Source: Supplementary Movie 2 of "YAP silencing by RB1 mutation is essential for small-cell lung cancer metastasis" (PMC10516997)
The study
The authors work with human small-cell lung cancer (SCLC) lines, which grow in suspension in ordinary culture. They ask how the transcription co-activator YAP and the tumour suppressor RB1 relate to cell movement and metastasis, using cells confined under a polymer layer and tumours grown in nude mice.

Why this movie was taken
It takes the observation of cell behaviour from the confinement chamber into a tumour in a mouse. The cells are H209 human SCLC cells labelled with the red fluorescent protein mScarlet, shown here in orange; the label marks the cells and is not an activity sensor. There is one panel. A white box stays at a fixed place; the paper does not explain it. The printed clock runs from 00;00;00;00 to 00;02;33;00. Its units are not stated; read as hours;minutes;seconds;frames, it spans 2 min 33 s. There is no scale bar. The tumour site, the microscope and whether doxycycline (which induces YAP in the study's mScarlet-labelled line) was given are not stated for this movie.

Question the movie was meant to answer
Do labelled cells in the tumour change position or shape over the recording, and if so, how and how quickly?

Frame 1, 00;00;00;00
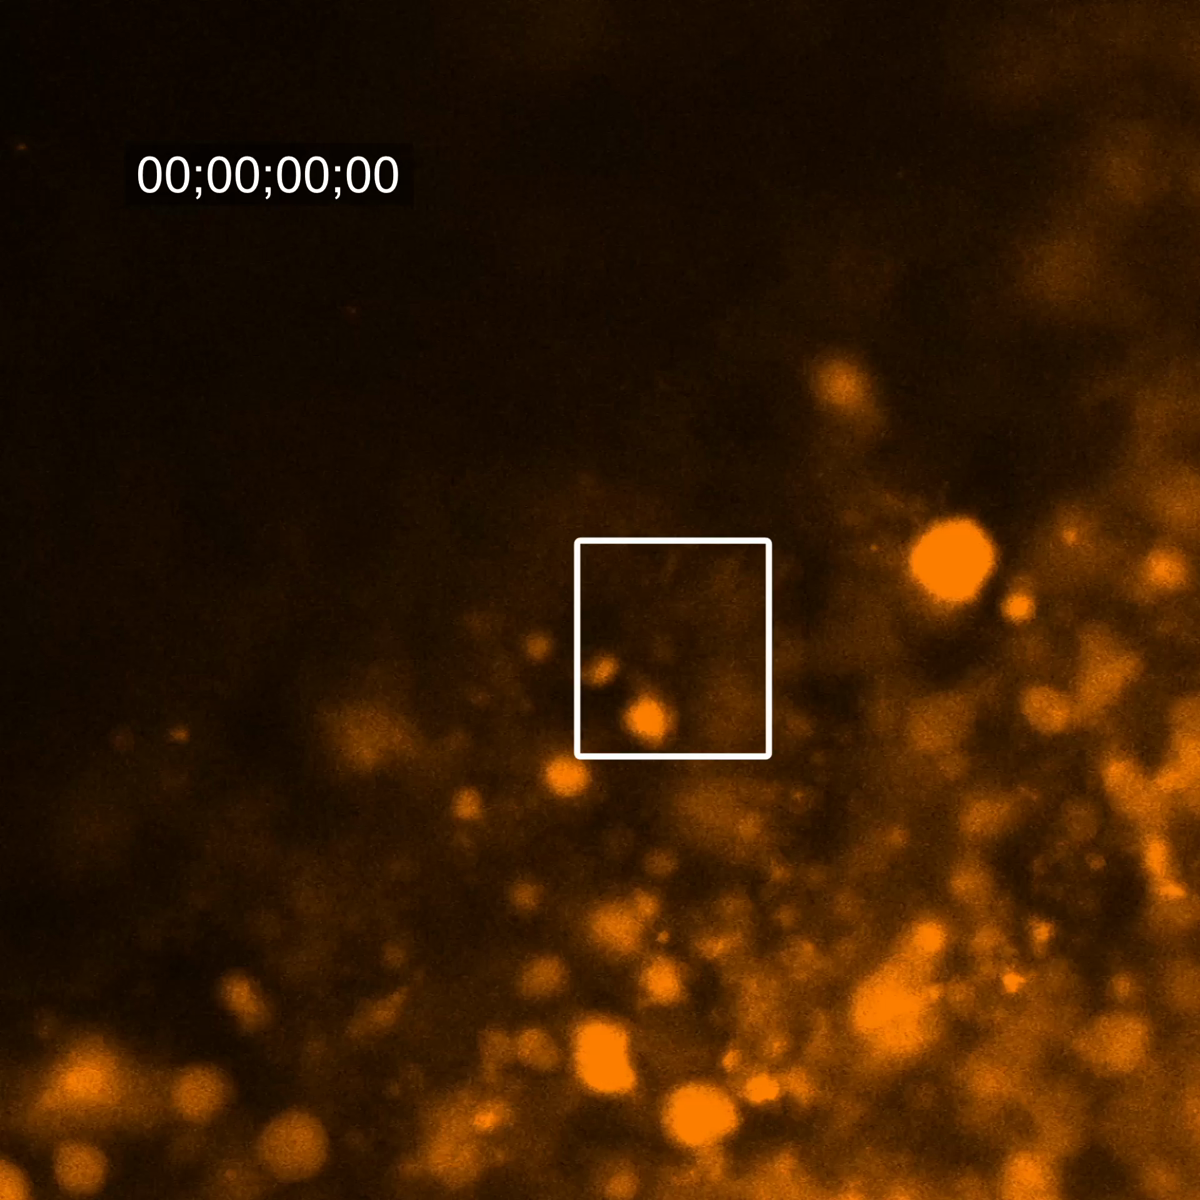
The tumour contains human H209 SCLC cells growing among mouse stroma, matrix and vessels, of which only the mScarlet-filled cancer cells are visible. SCLC typically loses RB1 and often silences YAP, along with much of the integrin and matrix-adhesion programme YAP supports, which fits its growth as floating clusters in culture. Weakly adherent cells need not be immobile: in other cell types, confinement lets a contractile actomyosin cortex drive blebs and amoeboid movement with little focal adhesion. The movie asks whether cells in a tumour, hemmed in by neighbours and matrix, move or change shape like this within minutes.

At the start, labelled cells crowd one side of the tissue and thin out toward a dark region, which could be a tumour margin, unlabelled tissue or simply a poorly imaged depth. Most in-focus cells are rounded, with a few elongated or lobed, and none shows a clear spread, mesenchymal shape; blur from deeper cells could hide thin protrusions. The smaller round bodies may be small cells, large blebs or apoptotic fragments. In the boxed area, one compact bright body lies beside a smaller one, with dim space ahead. A single frame cannot show whether either is motile, or even alive.

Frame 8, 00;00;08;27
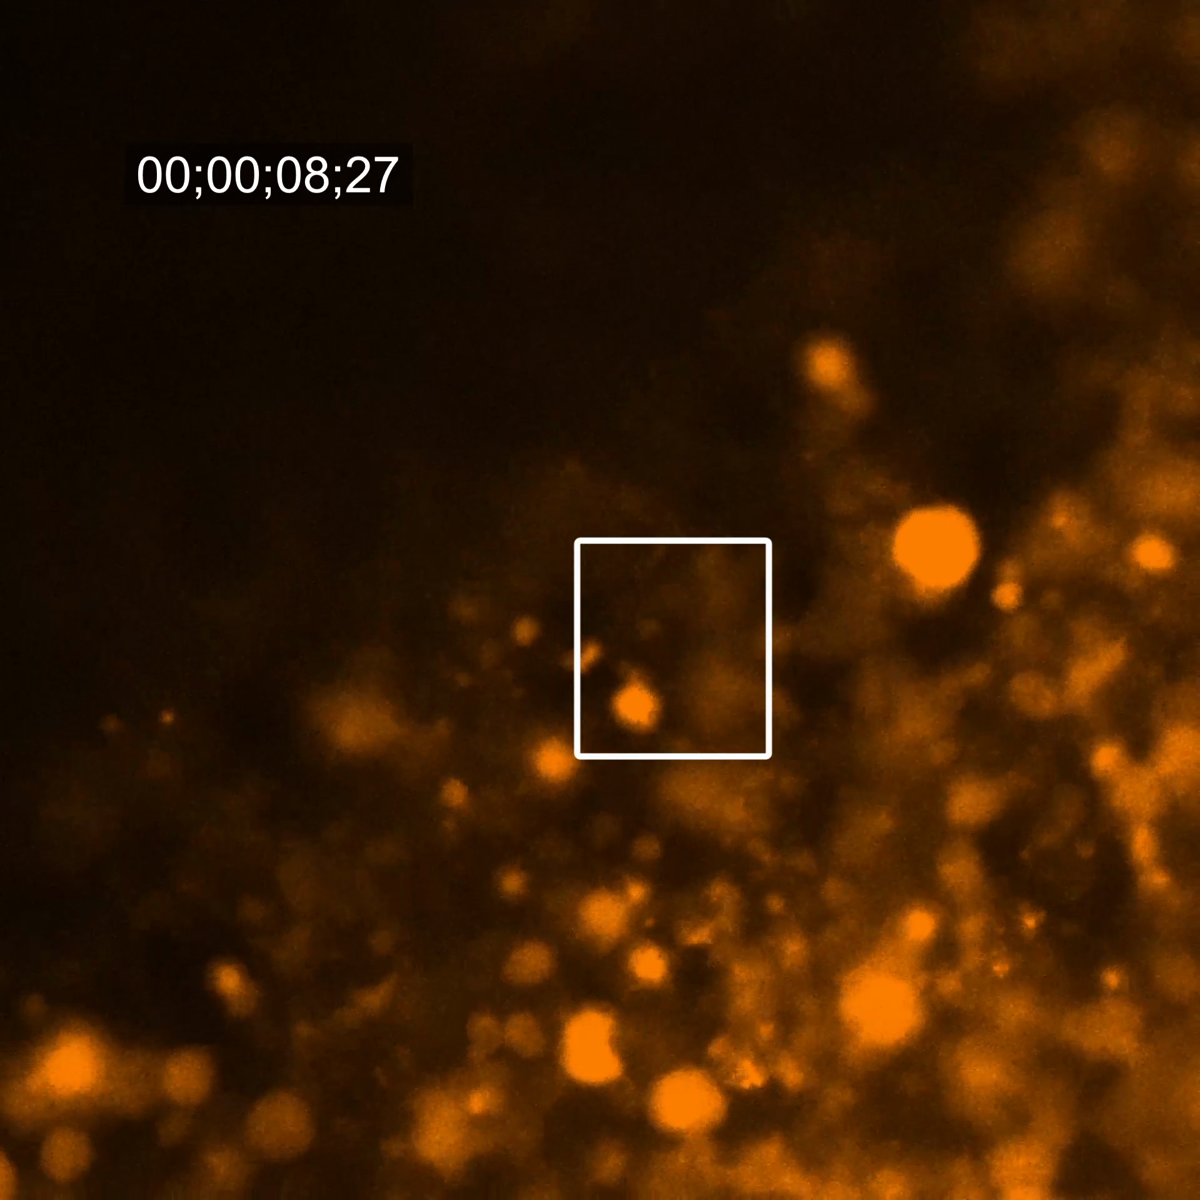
The tumour tissue is shifting as a whole, and no cell has yet shown migration of its own. The boxed cell, its small neighbour and cells far across the field, including isolated specks, all move in nearly the same direction by similar amounts, largely keeping their spacing. Independently crawling cells would not do this; slow tissue settling, swelling or stage drift probably carries them.

Against that shared drift, the boxed cell gains a small, faint projection on the side facing the dim space, clearest in the last few seconds. It could be an early bleb, a cytoplasm-filled bulge driven by cortical contraction, which can form within seconds in other cells. A notched cell deeper in the mass also becomes more indented on one side, possibly from cortical contraction or pressure from an unlabelled neighbour. Several cells sharpen or fade together, however, so tissue is also moving through focus, and this could reveal existing contours. Persistence or retraction of the projection would help separate these explanations.

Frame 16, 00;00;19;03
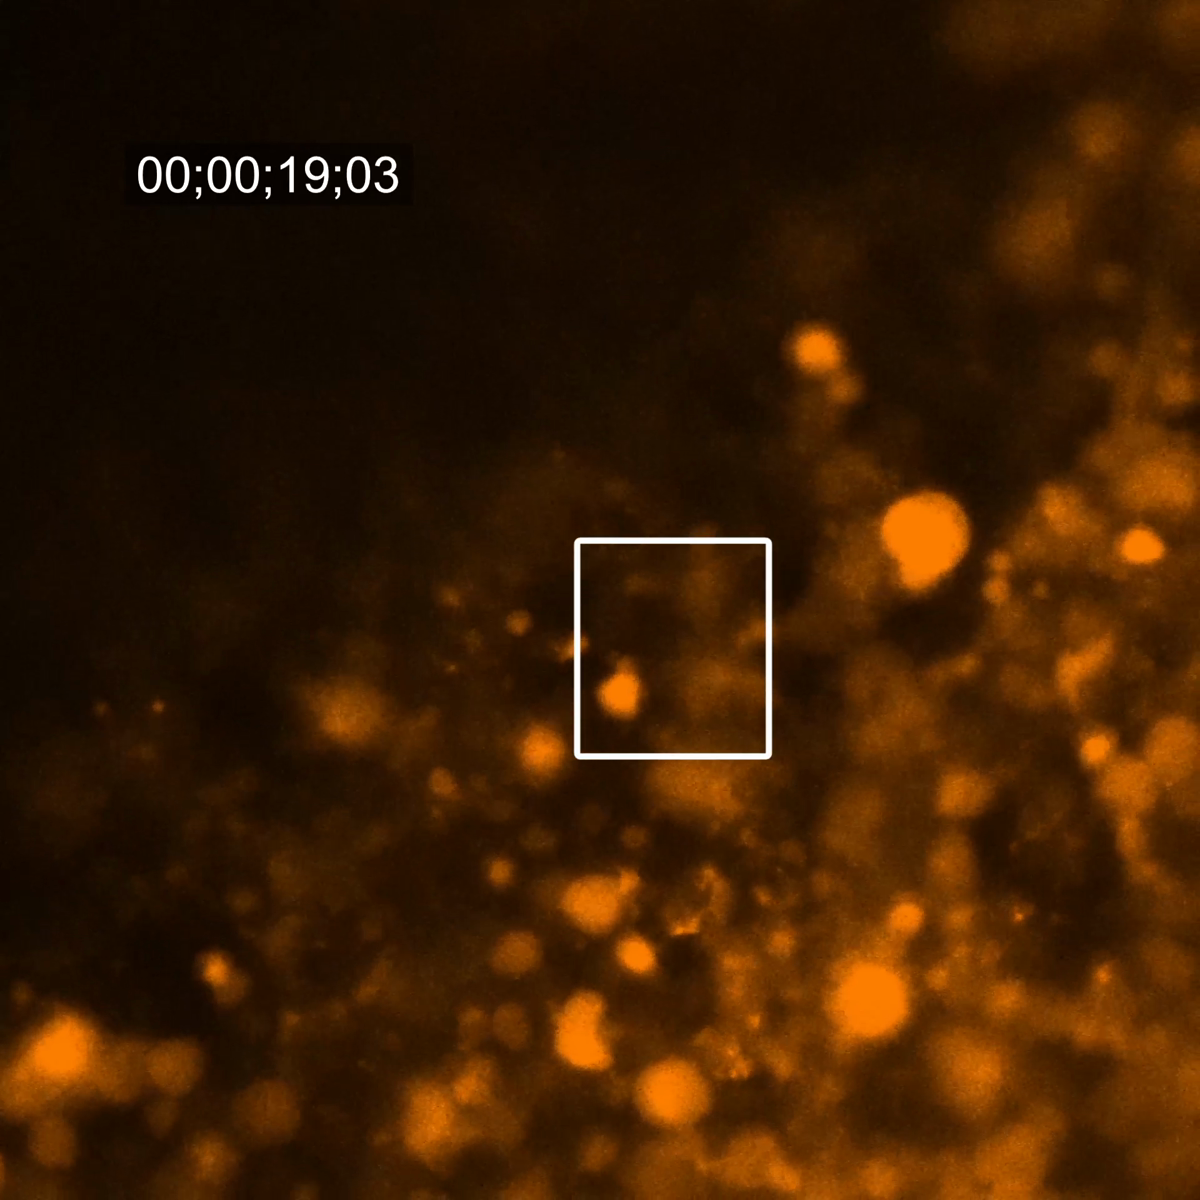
The tumour cells are still carried along together, while a few change outline within that shared drift. The boxed cell moves about as far and in the same direction as the large round cell, the isolated specks and most other neighbours, so its displacement is not evidence of crawling. Its projection has not retracted: over these ten seconds it brightens and merges with the body, leaving the cell tapered. Cytoplasm filling a bleb would do this, though blebs in other cells often last tens of seconds, so its fate remains open.

The large, previously round cell acquires a broad lobe on its lower side, appearing gradually from mid-interval, and the notched cell becomes more crescent-shaped. Local cortical weakening under actomyosin tension could produce the lobe, and contraction or a pressing neighbour the notch. However, other cells sharpen or broaden meanwhile, so a shift in focal depth may be exposing existing contours or an overlapping cell. mScarlet cannot show which, because it fills the cell without reporting cortex or myosin.

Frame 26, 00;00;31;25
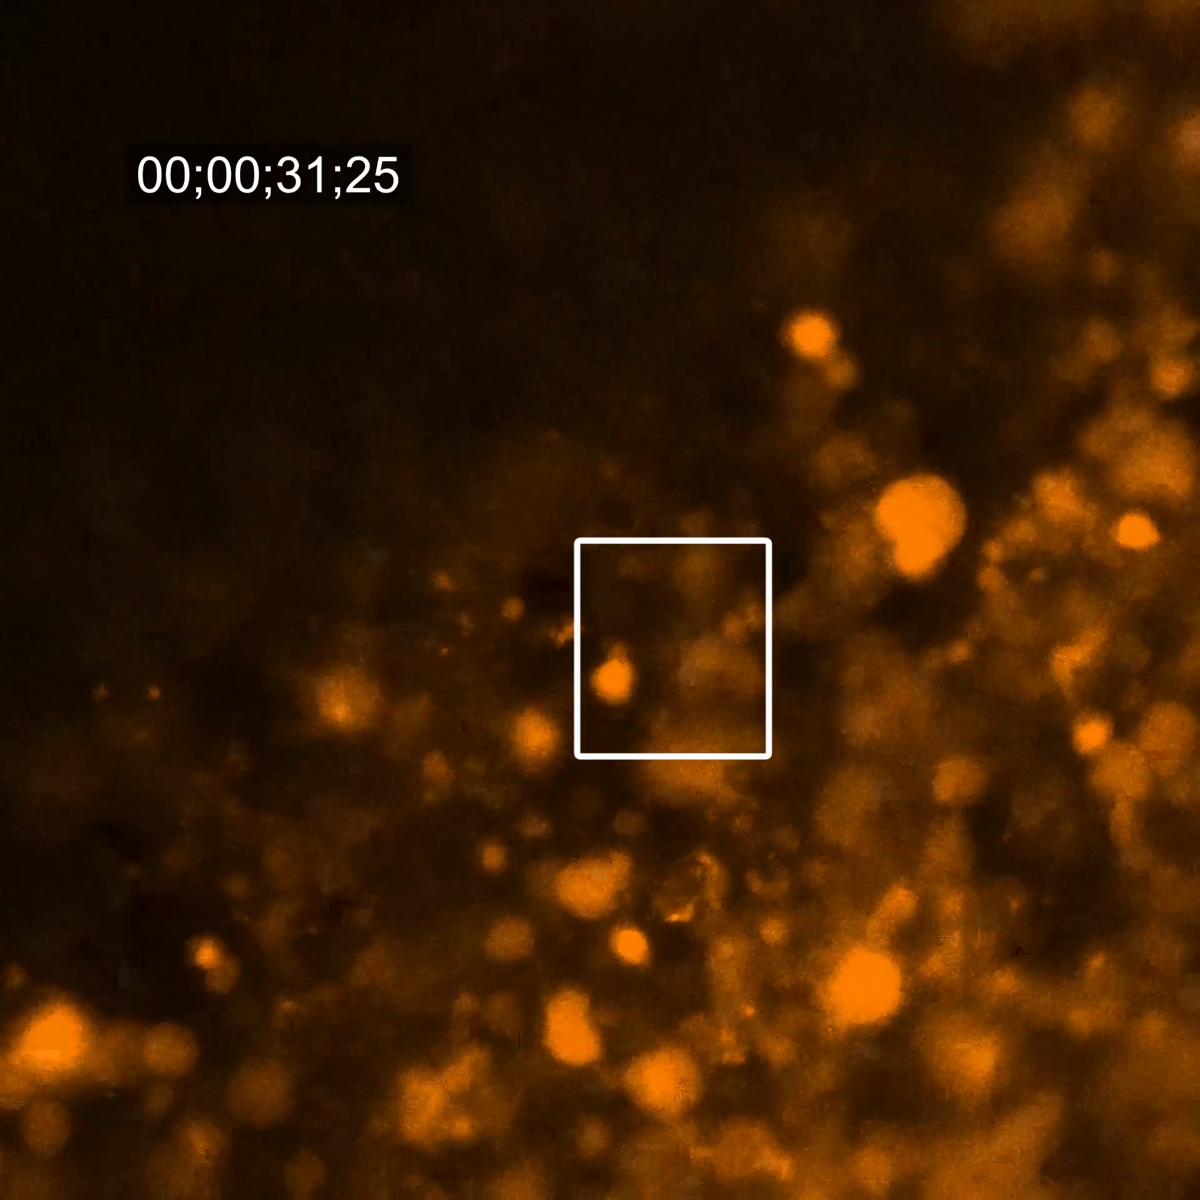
The tumour cells remain carried by the same tissue drift while a few outlines keep changing slowly. The boxed cell keeps pace with the large lobed cell and distant specks, so it still shows no crawling of its own. Its projection persists as a small, dimmer cap, now visible for over twenty seconds without clear extension or retraction. A stalled bleb could do this, but so could a fixed bump or an overlapping small body.

The large cell's lower lobe becomes fuller and more distinct, with a shallow waist above it. Cytoplasm pushed through a weakened or constricted cortex would give this gradual filling. Meanwhile, the crescent-shaped cell loses part of its notch, so that indentation is not a steadily deepening contraction; cortical relaxation or easing pressure from a neighbour might explain it. Dim cells and specks nearby also gain definition, keeping movement through focus a strong alternative for both changes.

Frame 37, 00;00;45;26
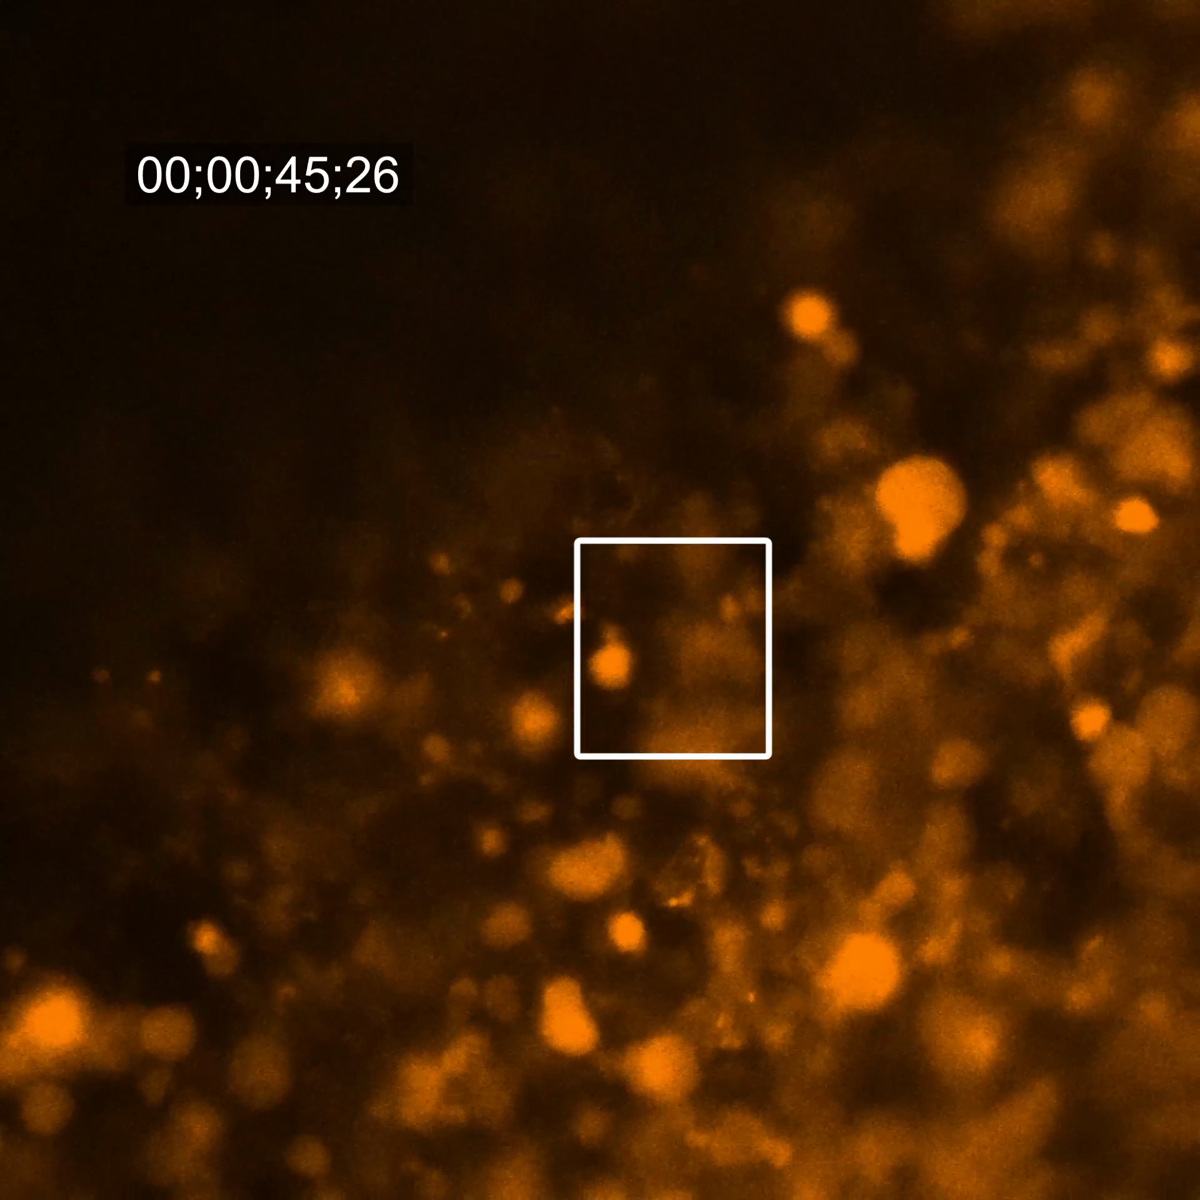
The tumour tissue keeps carrying its cells along, at about one cell radius or less in fourteen seconds, and no labelled cell breaks away. The boxed cell again keeps pace with its rounded neighbour and the distant specks. Cells nearer the dark region's far side move slightly farther than those deep in the mass, which hints at slow stretching or swelling of soft tissue rather than pure stage drift.

The boxed cell's body becomes rounder while its dim cap stands out on a narrower base, at nearly the same distance from the body's centre. The cap has therefore not visibly advanced or drawn the body after it, as a leading bleb would. A stable bleb held at a constricted neck would fit, and so would an adjacent fragment coming into focus. The large cell keeps its lobe without further clear growth, so any cytoplasmic flow into it has probably slowed.

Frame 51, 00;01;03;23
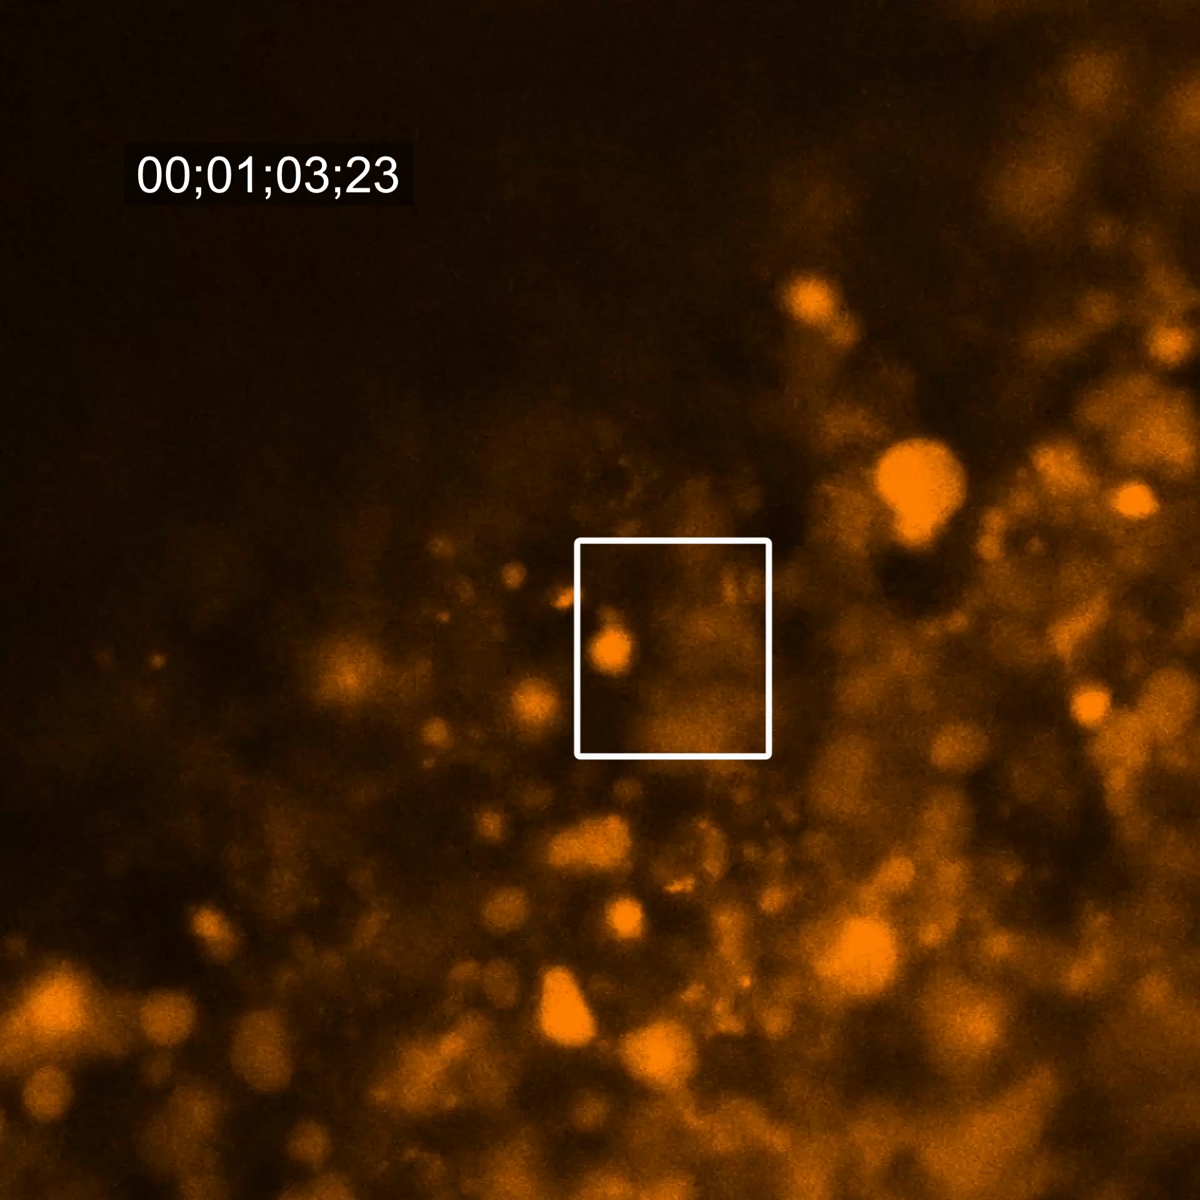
The tumour tissue goes on carrying its cells together, and still none crawls away on its own. Over 18 seconds the boxed cell and the distant specks move almost equally, but the large lobed cell goes slightly farther and the two-lobed cell deep in the mass least of all. Those differences fit the slow stretching suggested earlier better than drift of the whole stage.

The clearest shape change is in that two-lobed cell: what remained of its side notch fills in, mostly during the first half of the interval, and its upper end slims to give a smooth, tapered outline. Cytoplasm could be flowing back as a constricted cortex relaxes, or a pressing neighbour may have eased away. In the last few seconds the elongated cell just below the boxed area also starts to thin at one end, as a locally contracting cortex or outside pressure might cause. The boxed cell keeps its cap at steady brightness, and the large cell keeps its lobe, so neither protrusion is being retracted or is pulling its cell along.

